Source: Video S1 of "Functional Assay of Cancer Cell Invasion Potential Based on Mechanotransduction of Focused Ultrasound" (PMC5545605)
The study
The authors apply low-intensity focused ultrasound, a non-contact mechanical stimulus, to cultured human prostate and bladder cell lines that differ in how readily they invade Matrigel, and image calcium in many cells at once.

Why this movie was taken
It is one of a set filming different cell lines under the same type of stimulus. This one shows BPH-1 prostate cells, a weakly invasive line; the cells used were selected for not passing through a Matrigel chamber. No drug is described for this recording. Cells on a culture dish are loaded with Fluo-4 AM (grey; brighter when intracellular calcium rises). Single panel, widefield epifluorescence, 4x magnification. The transducer is 38 MHz, with a focus about 150 µm wide. A red asterisk marks the centre of the focus and is displayed only while ultrasound is on. In the methods, each recording lasts 300 s at 1 frame per s, with ultrasound from 50 to 200 s; playback is 60x real time. No clock or scale bar is visible in the first and last frames.

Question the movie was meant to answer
Does calcium fluorescence in BPH-1 cells change during focused ultrasound or not, and if so, where and when?

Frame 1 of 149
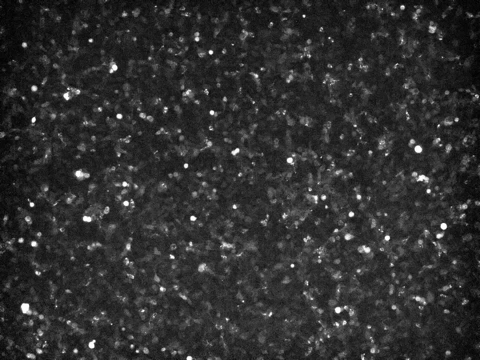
BPH-1 prostate epithelial cells cover this dish in a dense layer, and their cytosolic calcium is at an unstimulated baseline. No asterisk is displayed, so the ultrasound is off. Epithelial cells generally hold cytosolic calcium near 100 nM, using pumps that export it or load it into the endoplasmic reticulum. The steep gradients this leaves mean that opening plasma-membrane channels or IP3 receptors can raise calcium within seconds. Esterases inside the cells trap Fluo-4, which then brightens when it binds calcium.

The experiment asks whether a focused mechanical push opens such a route in weakly invasive cells. In other cells, force can gate mechanosensitive channels or trigger ATP release, which spreads calcium signals to neighbours through purinergic receptors. A response could therefore stay near the roughly 150 µm focus, spread beyond it, or not occur.

Most cells are dim, consistent with low resting calcium. The scattered, very bright round cells show no grouping that suggests a wave; they are probably rounded, loosely attached or damaged cells with more dye or high calcium. Bright specks in some cells may be dye trapped in organelles. Because Fluo-4 is not ratiometric, only a change in each cell's brightness over time will reveal a response.

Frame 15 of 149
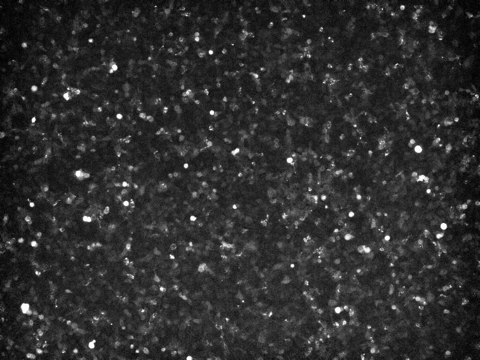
Most BPH-1 cells hold their resting calcium through roughly the first 30 s, estimating time from the frame count, but a scattered few fire on their own. No asterisk appears, so this is still the pre-stimulus baseline. Across the layer, most dim cells stay dim, the bright round cells stay equally bright and in place, and no front spreads. Calcium pumps and leaks are therefore probably in balance in most cells.

At least seven separate cells, far apart, each brighten and recover. The clearest, in the upper right part of the layer, raises its Fluo-4 signal nearly threefold by frame 10 and is back near rest within about 15 s, while its neighbours stay dim; another, at the upper edge, is already high in the first frames and fades by frame 10. Such fast rises with slower recoveries are probably spontaneous IP3-receptor release followed by pump clearance. Ultrasound cannot have caused them, so an isolated flash later would be weak evidence of a mechanical response. The steady brightness of the round cells fits the idea that they are heavily loaded or damaged rather than actively signalling.

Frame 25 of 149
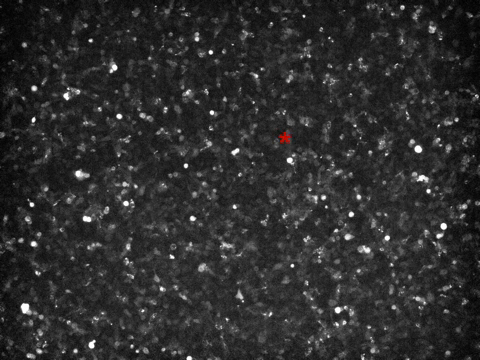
The ultrasound has just come on, and BPH-1 cells show no calcium response at the focus yet. The asterisk is absent at frame 24 and present now, close to the planned 50 s onset. Around it, dim cells keep their resting Fluo-4 signal. With at most a couple of seconds of stimulation, this is too early to call the line unresponsive, because ATP- or IP3-dependent signals can take several seconds to build. The force itself does seem to arrive: in this frame a bright round cell far from the focus abruptly dims, as if coming loose.

One spindle-to-triangular cell does raise its calcium, well below the focus and many cell diameters outside it. Its signal has already risen at frame 24, before the asterisk appears, and is clearly brighter now, while its immediate neighbours stay dim. A second dim cell, lying between it and the focus, is just starting to brighten. Cells were already pulsing singly before the ultrasound, one of them as late as frame 22, so spontaneous store release remains the likelier source, though a contribution from ultrasound to the later rise cannot be excluded.

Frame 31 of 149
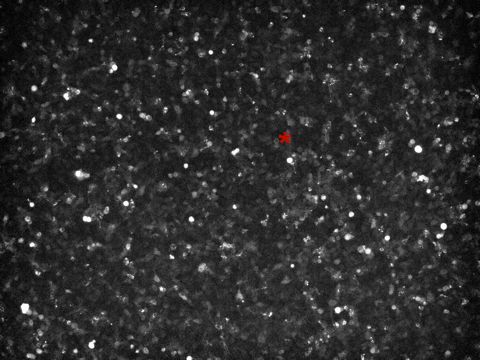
Ultrasound is now pushing loosely attached BPH-1 cells outward, yet cells at the focus still mount no detectable calcium response after roughly 12 to 16 s. About ten bright round cells, at many distances and on different sides of the focus, have each shifted almost directly away from it by up to about half a cell diameter, starting as the asterisk appeared; at least two bright cells have disappeared. Streaming fluid is probably dragging them, so force is reaching the dish well beyond the focus. Flat cells stay put.

Dim cells around the asterisk keep their resting Fluo-4 signal, and no rise spreads outward. Either the force is not gating enough calcium entry to detect or pumps are absorbing it. A delayed response remains possible.

The triangular cell far below the focus peaks at frame 26 and has now lost more than half of its rise, with neighbours dim, as its pumps clear calcium. Other cells pulse separately: the one between it and the focus peaks at frames 26 to 27, and an elongated cell about 15 cell diameters from the focus is at its peak now. Beside one round cell that vanished, a bright cell flares as it goes; this could be a tug or released ATP, or coincidence.

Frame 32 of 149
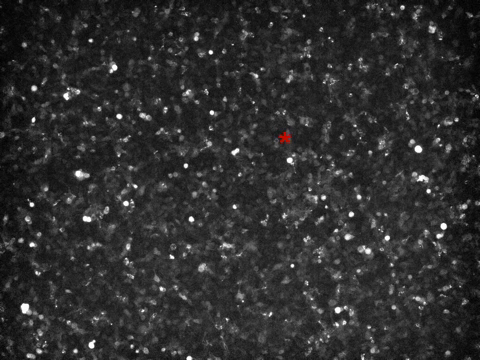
BPH-1 cells around the focus still hold resting calcium over this step of about 2 s, with ultrasound on. The whole layer brightens by about 4 percent, but equally in every region, so this is probably illumination rather than calcium. The dim cells near the asterisk show no rise of their own, and nothing passes from cell to cell, so there is still no sign of mechanically gated entry or a spreading ATP signal large enough for Fluo-4 to detect.

The triangular cell far below the focus drops another step while its neighbours stay steady. Its pumps (probably SERCA into the endoplasmic reticulum and PMCA across the plasma membrane) are outpacing any remaining release or entry. Recovery while the stimulus continues shows that ultrasound is not sustaining this cell's signal, which fits a spontaneous pulse, although it cannot exclude a brief, self-terminating response. The elongated cell closer to the focus stays near its peak, and another cell a few cells away from it begins to rise, so separate cells are at different phases of separate pulses.

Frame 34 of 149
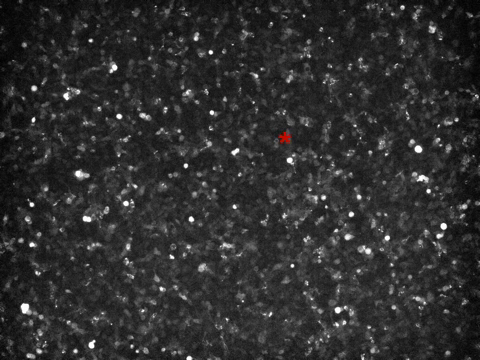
The triangular cell far below the focus is bringing its calcium nearly back to rest. Its Fluo-4 signal falls at each step over these roughly 4 s, until its body is only slightly brighter than the surrounding layer. Clearance is therefore gradual, over several seconds, probably because SERCA and PMCA pumps are working as release through IP3 receptors shuts off. The whole pulse, from first creep to near-recovery, lasts about 20 s, which is typical of a single store-release transient in other epithelial cells. None of its neighbours has followed, so it has not passed on enough IP3 or ATP to recruit them.

Other cells are out of step with it. The elongated cell nearer the focus is now falling from its peak, while a cell about five cell diameters from it climbs to its own peak at frame 34. With only two cells, this cannot be read as spread.

At the focus, BPH-1 cells remain at resting calcium after about 20 s of ultrasound, with no local rise or outward wave. The continued silence makes a fast mechanosensitive response less likely, but most of the planned stimulus is still to come, so a slow response remains possible.

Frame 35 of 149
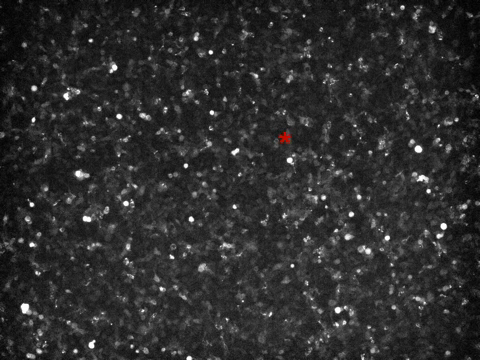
BPH-1 cells show no clear new calcium pulse over this step of about 2 s, with ultrasound still on. Around the focus, dim cells keep their resting Fluo-4 signal after roughly 20 s of stimulation, and no rise passes outward. Any calcium entering through force-gated channels is therefore either too little for Fluo-4 to reveal at this magnification or is being cleared as fast as it enters.

Pulses already under way elsewhere continue: the elongated cell and the one that peaked after it are both falling. The triangular cell far below the focus stays only slightly brighter than its surroundings. Any further dimming is close to the flicker between frames, so the fast part of its recovery is over. Its pumps have probably brought calcium close to the level where leak and export balance. It has not fired again and its neighbours remain quiet, so continued ultrasound is not driving repeated release there, though a single pulse cannot rule out later oscillations.

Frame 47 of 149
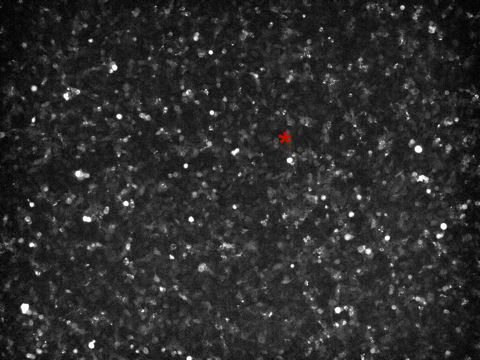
BPH-1 cells near the focus stay at resting calcium for another 24 s or so, bringing the ultrasound exposure to roughly 45 s by frame count. Dim cells around the asterisk do not brighten, and no rise moves outward from the focus. Elsewhere, single cells keep pulsing: one fires a double peak (frames 34 and 38 to 39), and others, well outside the focus, peak near frames 43 to 44.

This extends the silence at the focus past the early window. In other cells, ATP release or IP3-driven store release usually becomes visible within tens of seconds, so a merely slow start is now a weaker explanation. Probably the force opens too few channels, or releases too little ATP, to bring the endoplasmic reticulum to its release threshold. Small calcium changes could still escape Fluo-4 at 4x.

One of the later cells lies next to the elongated cell and peaks about 25 s after it. That is slow for direct coupling and may be coincidence. The triangular cell does not fire again. The scattered pulses show that many cells can produce a rise this dye detects, making general dye failure an unlikely reason for the quiet focus.

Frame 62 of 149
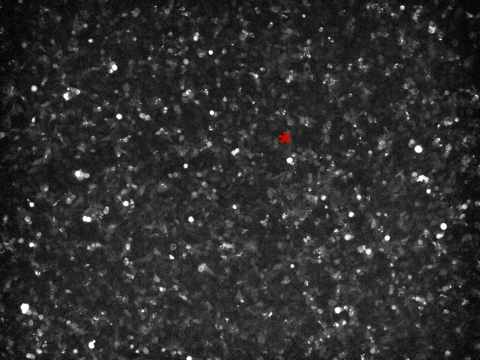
BPH-1 cells near the focus remain at resting calcium through another 30 s or so, about halfway through the planned ultrasound period by frame count. Dim cells around the asterisk show neither a sharp rise nor a gradual climb, and no signal moves outward. Further away, about ten cells pulse separately. A cell at the upper edge that had already pulsed before the ultrasound fires again at frame 53, and a small cell touching the triangular cell fires at frame 58, while the triangular cell itself stays at rest. That is about a minute after the triangular cell's own peak, too late for one to have triggered the other directly.

Sustained entry through leaky channels, store-operated channels or membrane damaged by the stimulus would probably raise Fluo-4 near the focus over tens of seconds, unless pumps matched it. Calcium export and uptake therefore still seem to balance leak there.

The very bright round cell beside the focus keeps its position and brightness, although round cells further out were pushed outward at onset. Its steady signal is weak evidence about calcium, because a cell this bright may be near saturation; the dim neighbours are the better test.

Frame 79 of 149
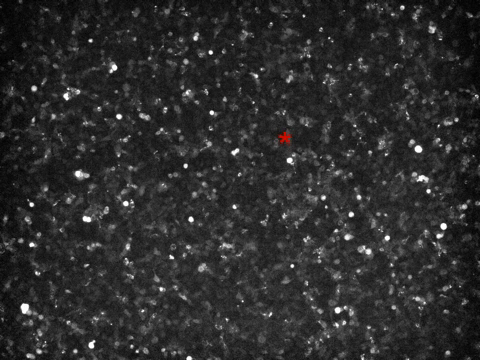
BPH-1 cells near the focus keep their resting calcium for another 34 s or so, taking the ultrasound exposure to nearly 110 s by frame count. Dim cells around the asterisk neither flash nor climb clearly, and no rise passes to their neighbours. Single cells elsewhere keep firing about once every few seconds across the field, at scattered places. Some are repeaters: one that first peaked at frame 12 and one that peaked at frame 13, both before the ultrasound, peak again near frames 70 and 73. Their pulses therefore do not need the stimulus. The triangular cell that pulsed near onset stays quiet.

The layer as a whole looks very slightly dimmer, which would fit gradual Fluo-4 bleaching, leakage or lamp drift and could mask a very small, slow calcium rise. It could not hide a transient like these. Most probably, the force at this focus is still too weak, or these cells' mechanosensitive entry and ATP release too limited, to start the store release that would amplify a signal.

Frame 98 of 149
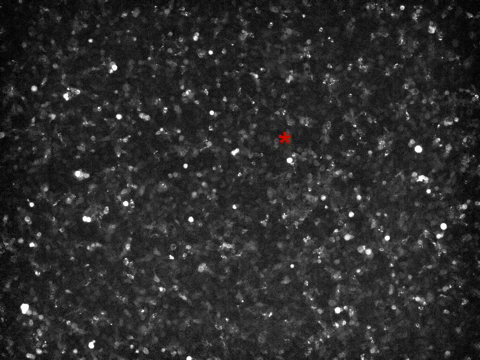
Most BPH-1 cells at the focus keep their resting calcium for another 38 s or so, bringing the ultrasound exposure to nearly 150 s by frame count, almost the whole planned period. The asterisk is still displayed, and no flash or outward spread appears. One exception is small: a cell tucked against the very bright round cell, close to the focus, climbs by about a third until roughly frame 90 and then slowly declines. It could be slow calcium entry in one cell, but it is late, neighbours do not follow, and cells far away show similar slow rises.

Isolated pulses continue far from the focus, for example two at frame 82 and others between frames 92 and 98, while the triangular cell stays quiet.

The silence covers both fast channel gating and slower accumulation of ATP or IP3. Probably the force never brings cytosolic calcium or IP3 to the level at which IP3 receptors release calcium regeneratively across the group. The movie cannot say which step is limiting: weak force sensing, little ATP release or poor purinergic coupling would all look the same, and no ATP or ionophore is described as a test. The remaining question is whether removing the force triggers a rise.

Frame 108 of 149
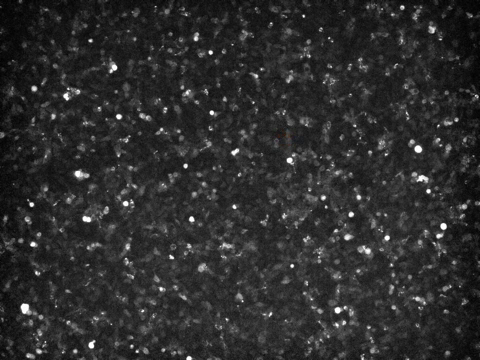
BPH-1 cells at the focus show no calcium response when the force is removed. The asterisk disappears between frames 99 and 100, close to the planned 200 s. Over the following 16 s or so, the dim cells there, including those the asterisk had covered, keep their resting Fluo-4 signal, and no rise spreads outward. Several bright round cells that were pushed outward at onset now slide part of the way back toward the focus, so the push really has ended.

Far below the focus, the triangular cell raises its calcium again. It is nearly at rest at frame 100, peaks at frame 103 and is fading by frame 108, while its neighbours stay quiet. It sits in the same place with the same resting outline, though this time its tapering process stays dim. Such a fast rise and slower decline fits store release through IP3 receptors followed by pump clearance.

It is not alone: about ten other cells pulse between frames 100 and 108, one of them only several cell diameters from the former focus. Some, like the cell at the upper edge, are firing for the third time, at intervals of about 95 s. Most are probably spontaneous, but so many close to offset leaves open a weak, scattered response to a change in force or flow.

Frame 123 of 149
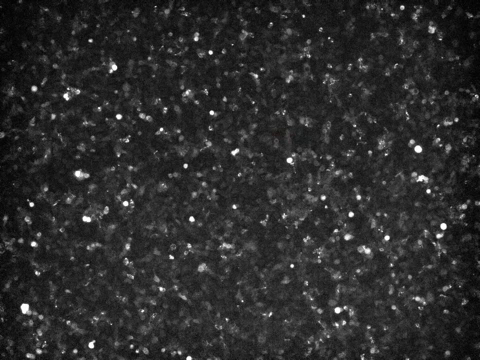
The triangular cell far below the focus finishes its second calcium pulse and returns to rest. Its Fluo-4 signal falls most of the way within about 6 s and is close to the surrounding layer by frame 113, then stays low to frame 123. Rise to recovery takes roughly 20 to 25 s, similar to the pulse near onset, although this one decays with the ultrasound off. Clearance therefore does not depend on the stimulus, and probably reflects IP3 receptors closing while SERCA and PMCA remove calcium. Its pulses lie about 155 s apart, which could be a slow intrinsic rhythm or coincide with force changes; two pulses cannot separate these, but other cells here repeat at intervals of about 80 to 200 s that match no force change.

A few more single cells fire after the force has ended, including a strong, isolated pulse at frame 110 and a long one near frame 118 at the lower edge, in a cell that also fired during the ultrasound.

At the former focus, BPH-1 cells show no flash for nearly 50 s after the force ends and no spreading rise. A delayed ATP- or store-driven rebound is now unlikely.

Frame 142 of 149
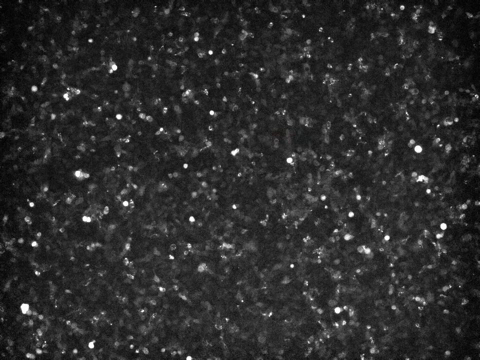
Most BPH-1 cells stay at resting calcium through another 38 s or so, to more than 80 s after the ultrasound stopped by frame count. At the former focus, the dim cells neither flash nor drift upward, and no rise moves through the layer. Scattered cells far from it still pulse singly, at least six of them, including the cell between the triangular cell and the focus, which fires for a third time near frame 133. Isolated firing therefore carries on without the force, at about the rate seen before it.

The lack of a late climb argues against slow calcium overload from membrane injury, and cells near the focus show no obvious dye loss. Export and store uptake therefore probably still match leak, as before stimulation.

The triangular cell far below the focus does not fire a third time. This does not test the idea of a slow rhythm, because a third pulse about 155 s after the second would fall after the recording ends. The evidence so far fits a line with little or no detectable response at the focus and a steady background of isolated calcium pulses.

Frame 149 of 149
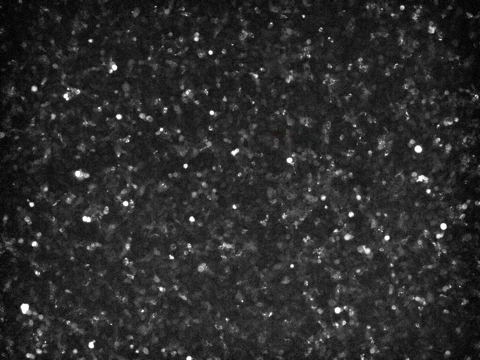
Most BPH-1 cells end the recording at resting calcium, nearly 100 s after the ultrasound stopped by frame count. Over the last 14 s or so, dim cells at the former focus keep their Fluo-4 signal, the triangular cell stays quiet, and no rise spreads. Two or three isolated cells fire once more near frame 146, among them one that pulsed before and during the ultrasound.

For the whole movie, then, the stimulus evokes no clear calcium flash at the focus and no wave beyond it, either during the roughly 150 s of force or after. The transients are isolated pulses scattered over the layer before, during and after ultrasound; most are probably spontaneous, although slight crowding of pulses around onset and offset leaves a link to force changes open.

In invasive breast, prostate and bladder lines, similar stimulation evokes widespread calcium signals, but not in BPH-1 (PMC7325310). These cells can release calcium, and the outward push on round cells shows that force reached the dish. They probably lack enough force-gated release, ATP release or purinergic coupling to recruit one another, but this movie cannot tell which. Without an invasive line here, it also cannot by itself tie the silence to weak invasiveness.

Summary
BPH-1 cells keep cytosolic calcium low by balancing leak against export and store uptake. Force could disturb this through mechanosensitive channels or ATP release, and IP3-driven store release could then amplify the signal. Here that balance holds at the focus. By frame count (about 2 s per frame), ultrasound starts near 50 s (frame 25) and stops near 200 s (between frames 99 and 100). The push is real: about ten loosely attached round cells shift away from the focus at onset, by up to about half a cell diameter, at least two bright cells disappear, and several slide part of the way back at offset. Yet cells around the focus show no Fluo-4 flash, and no wave crosses the layer. Instead, single cells all over the dish pulse for roughly 10 to 30 s each, before, during and after ultrasound, about 80 clear pulses in all. Several repeat, about 80 to 270 s apart. One triangular cell far below the focus peaks near 52 s, beginning just before the asterisk appears, and again near 206 s. These pulses are probably store release followed by SERCA and PMCA clearance. Force sensing, ATP release or purinergic coupling is probably too weak here to recruit the layer.

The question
No, not at the focus: Fluo-4 signal shows no flash there during ultrasound or after it (frames 32, 47, 62, 79, 98, then 108 to 149), and nothing spreads. One cell close to the focus climbs slowly by about a third, peaking near frame 90; its cause is unknown. Elsewhere calcium does change, in isolated cells: about 2 clear pulses per 10 s before, 3 during and 3 after ultrasound, with no concentration at the focus. Pulses are somewhat denser in the 20 s after onset and after offset (about 9 and 12, against about 5 in other 20 s spans), a hint too small to call a response. In the companion PC-3 recording, by contrast, cells near the focus light up within about 20 s of onset and the signal then spreads across the field. The movie answers clearly for large or spreading responses, but only partly for small ones and for cells hidden under the asterisk.

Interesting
1. Many cells pulse repeatedly without a wave: one peaks near frames 3, 53 and 100, another near 12, 70 and 145. I am confident that they fire before any ultrasound, but unsure whether onset and offset add pulses. Sham recordings and randomly timed stimuli would test this.

2. Pulses rarely recruit neighbours. A cell touching the triangular one fires about a minute after it, and a few adjacent pairs fire 15 to 25 s apart, which is slow for direct coupling. This could mean weak gap-junction or ATP signalling; in PC-3 cells, spread is blocked by apyrase and by P2 receptor antagonists (PMC7325310). I am confident of the confinement but not of the mechanism. Local ATP application or uncaging IP3 in one cell would test it.

3. The outward shift of round cells starts with the ultrasound and partly reverses at its end, so I am confident that ultrasound drives it, probably by fluid streaming. A bright cell beside one that vanished flares as it goes, which could be a tug, released ATP or coincidence. Tracer beads would map the flow, and repeated dislodging of single cells with propidium iodide present would test the flare.

